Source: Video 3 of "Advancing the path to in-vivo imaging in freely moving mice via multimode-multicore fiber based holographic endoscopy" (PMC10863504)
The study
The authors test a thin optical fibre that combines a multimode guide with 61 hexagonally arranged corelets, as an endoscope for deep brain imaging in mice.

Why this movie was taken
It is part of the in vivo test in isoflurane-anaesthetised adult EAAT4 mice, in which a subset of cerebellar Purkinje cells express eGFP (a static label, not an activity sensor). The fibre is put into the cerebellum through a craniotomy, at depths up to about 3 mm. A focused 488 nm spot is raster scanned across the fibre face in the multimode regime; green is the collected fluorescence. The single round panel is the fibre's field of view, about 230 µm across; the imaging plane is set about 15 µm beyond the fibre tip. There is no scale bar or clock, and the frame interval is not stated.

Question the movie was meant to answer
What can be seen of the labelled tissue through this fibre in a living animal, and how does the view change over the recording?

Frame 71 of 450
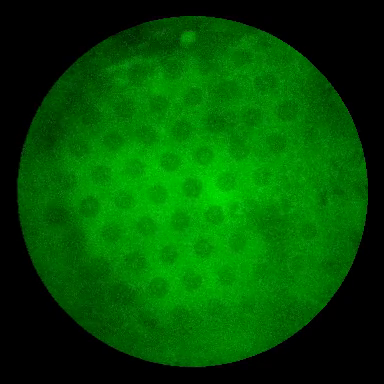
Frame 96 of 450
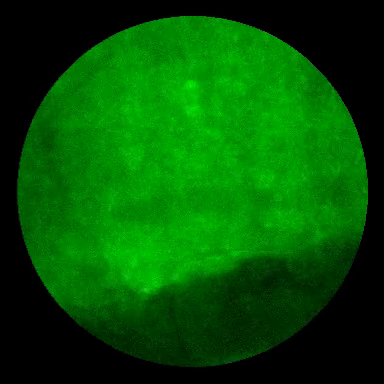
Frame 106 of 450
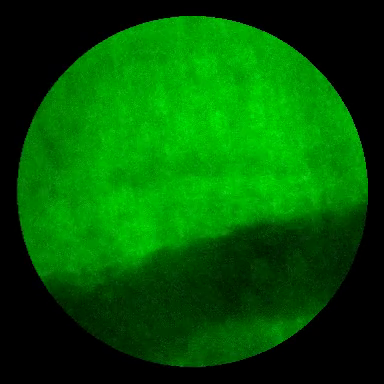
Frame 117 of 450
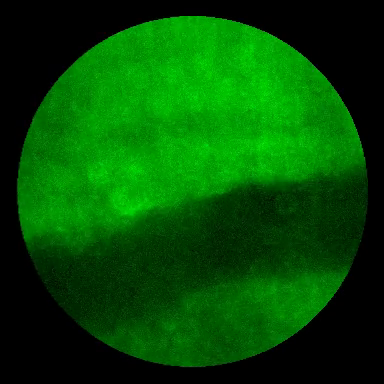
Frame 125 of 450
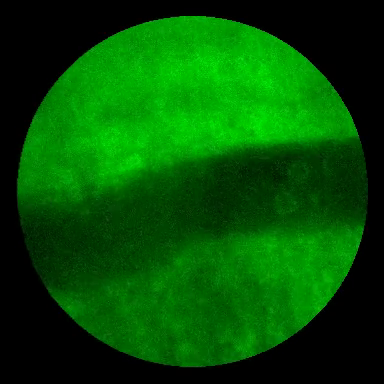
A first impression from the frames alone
Stepwise motion changes from clean jumps with full rests to smaller, rarer jumps with creep. Seen: early jumps are about 10 µm, every three or four scans, with stillness between. From about frame 125 creep of 1–2 µm per scan appears, and jumps later become fewer and shrink to 6–9 µm and then a few µm. Inference: a driven step may at first move tissue rigidly and later be partly absorbed by soft tissue held at the tip, so the creep tail may carry a mechanical readout of cortex. A changed drive protocol could produce the same slowing of jump rate, but would not by itself explain the onset of creep.

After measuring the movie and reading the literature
Brain tissue creeps after each fibre step
When an imaging fibre was moved in steps at a living mouse cerebellum, the labelled tissue at first jumped about 10 µm and stopped dead, but later kept sliding slowly after each jump; why the sliding began could not be tested.

The cause could not be tested: these files hold no motor log, force, clock or rigid target. Evidence from Video 2 also weakens the favoured mechanism. What can be tested is the movement.

A fibre endoscope lowered to a living cerebellum looks at tissue it is about to push. The first reader saw clean jumps give way to jumps followed by creep. I removed duplicate frames, tracked three row blocks and, separately, the edge of a dark vessel-like band.

In Video 3 the change is real. Dropping the first scan after each jump, 0 of 4 steps creep at frames 87–111, 2 of 3 at 112–138, and 19 of 20 at 139–330. The edge shows the same onset. Creep slows after each jump, for example 1.8, 1.2, 0.9, 0.9, 0.8 µm per scan at 201–250. Before frame 87 rest is demonstrated only in the top block, because the fixed corelets mask motion elsewhere.

Three details of the first account change. Creep begins nearer 111–120 than 125. Jumps grow to about 13–15 µm before shrinking. And jump plus tail is 10–25 µm later, so a constant step 'partly absorbed' does not fit simply.

Video 2 repeats this weakly. Clean steps come first (0 of 5 creep; 37 still scans at 0.04 ± 0.16 µm). Later 5 of 8 creep, but only 1 of 5 once the first scan is dropped: tails there are short.

A loaded tip, with tissue relaxing and slipping past it, is the favoured cause at about 55%. Three measurements oppose it. In Video 2 the corelet pattern, my proxy for approach, is gone by about frame 84, yet steps stay mostly clean to 171. Tail size does not follow jump size (rho 0.26, p=0.30, 17 steps). Both movies also drift backwards without jumps later. A changed or yielding drive is the main rival, though creep starts while steps still come every three to five scans.

The authors mention tissue displacement from the large fibre; the passages and Figs 2, 4 and 5 that I saw show no steps or creep. Relaxation on a halted probe is known as falling force (PMC13303758). What is left as new is only the view: slow motion after each step seen through the probe itself, in one movie clearly and one weakly. Logged steps into a rigid target, agarose and brain would decide the cause.

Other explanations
1. Changed drive, or a stage or fibre that settles slowly under load: about 25%. For: spacing lengthens, commands are unlogged, tail does not scale with jump. Against: creep starts while spacing is still 3–5 scans, and the clean phases show no settling.

2. Drift of the brain or stage that does not depend on steps (breathing, swelling, slow withdrawal): about 15%. For: jump-free drift in Video 2 at 228–320 and Video 3 at 350–380, and a nonzero plateau. Against: drift in Video 3 at 139–330 restarts fast after each jump and slows.

3. Tracking or raster artefact: about 5%. For: the corelets mask motion early; jumps landing mid-scan split over two scans, which could supply the one-scan tails of Video 2. Against, for Video 3: an independent edge shows the onset, tails last 5 scans, and 19 of 20 steps keep creep without the first rest scan.

4. First reader's 'constant step partly absorbed by tissue': not favoured. Jump plus tail reaches 20–25 µm in several late steps, above the clean 10–12 µm. Several commands per visible jump could rescue it; untestable.

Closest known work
Nearest: PMC13303758 (opened, passages). When a probe was halted at 4 mm in rat brain, 'the force gradually decreased due to tissue relaxation'. Same: response after a stopped probe. Different: force rather than tissue motion, one stop rather than many steps. Left as new: the slow motion after each step seen through the probe's own tip.

- PMC7011942 (opened, passages): electrodes inserted in ~250 µm steps in mouse cortex, displacement by optical flow between steps; no within-step creep in the passages read.
- PMC4937066 (opened, passages): porcine brain relaxation under a held indenter; displacement maps in phantoms.
- PMC6249210 (opened, passages) and PMC6298975 (opened, passages): multimode-fibre imaging during penetration; no creep analysis found.
- PMC6331571 (opened, passages): slow insertion may let tissue accommodate; dimpling noted.
- PMC8323825 (opened, early passages): dimpling and rupture forces.

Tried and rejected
- File frame timing: rejected, about one in five frames is a duplicate.
- Rest in all blocks before frame 87: rejected, corelets mask motion.
- Steady shrinkage of jumps and onset only at 125: not supported.
- Corelet fading as a contact marker: agrees in Video 3, fails in Video 2.
- Tail proportional to jump: not found.
- Full repeat in Video 2: narrowed to a weak repeat.
- Exactly rigid motion: block sums differ by 13–20% at 140–200 and 251–330.
- Late jumps and tails differ in direction (dx/dy about 0.3–0.4 against 0.2); mid-scan timing may contribute; not pursued.
- Eight literature searches found no report of creep seen through an imaging fibre; a limited search.

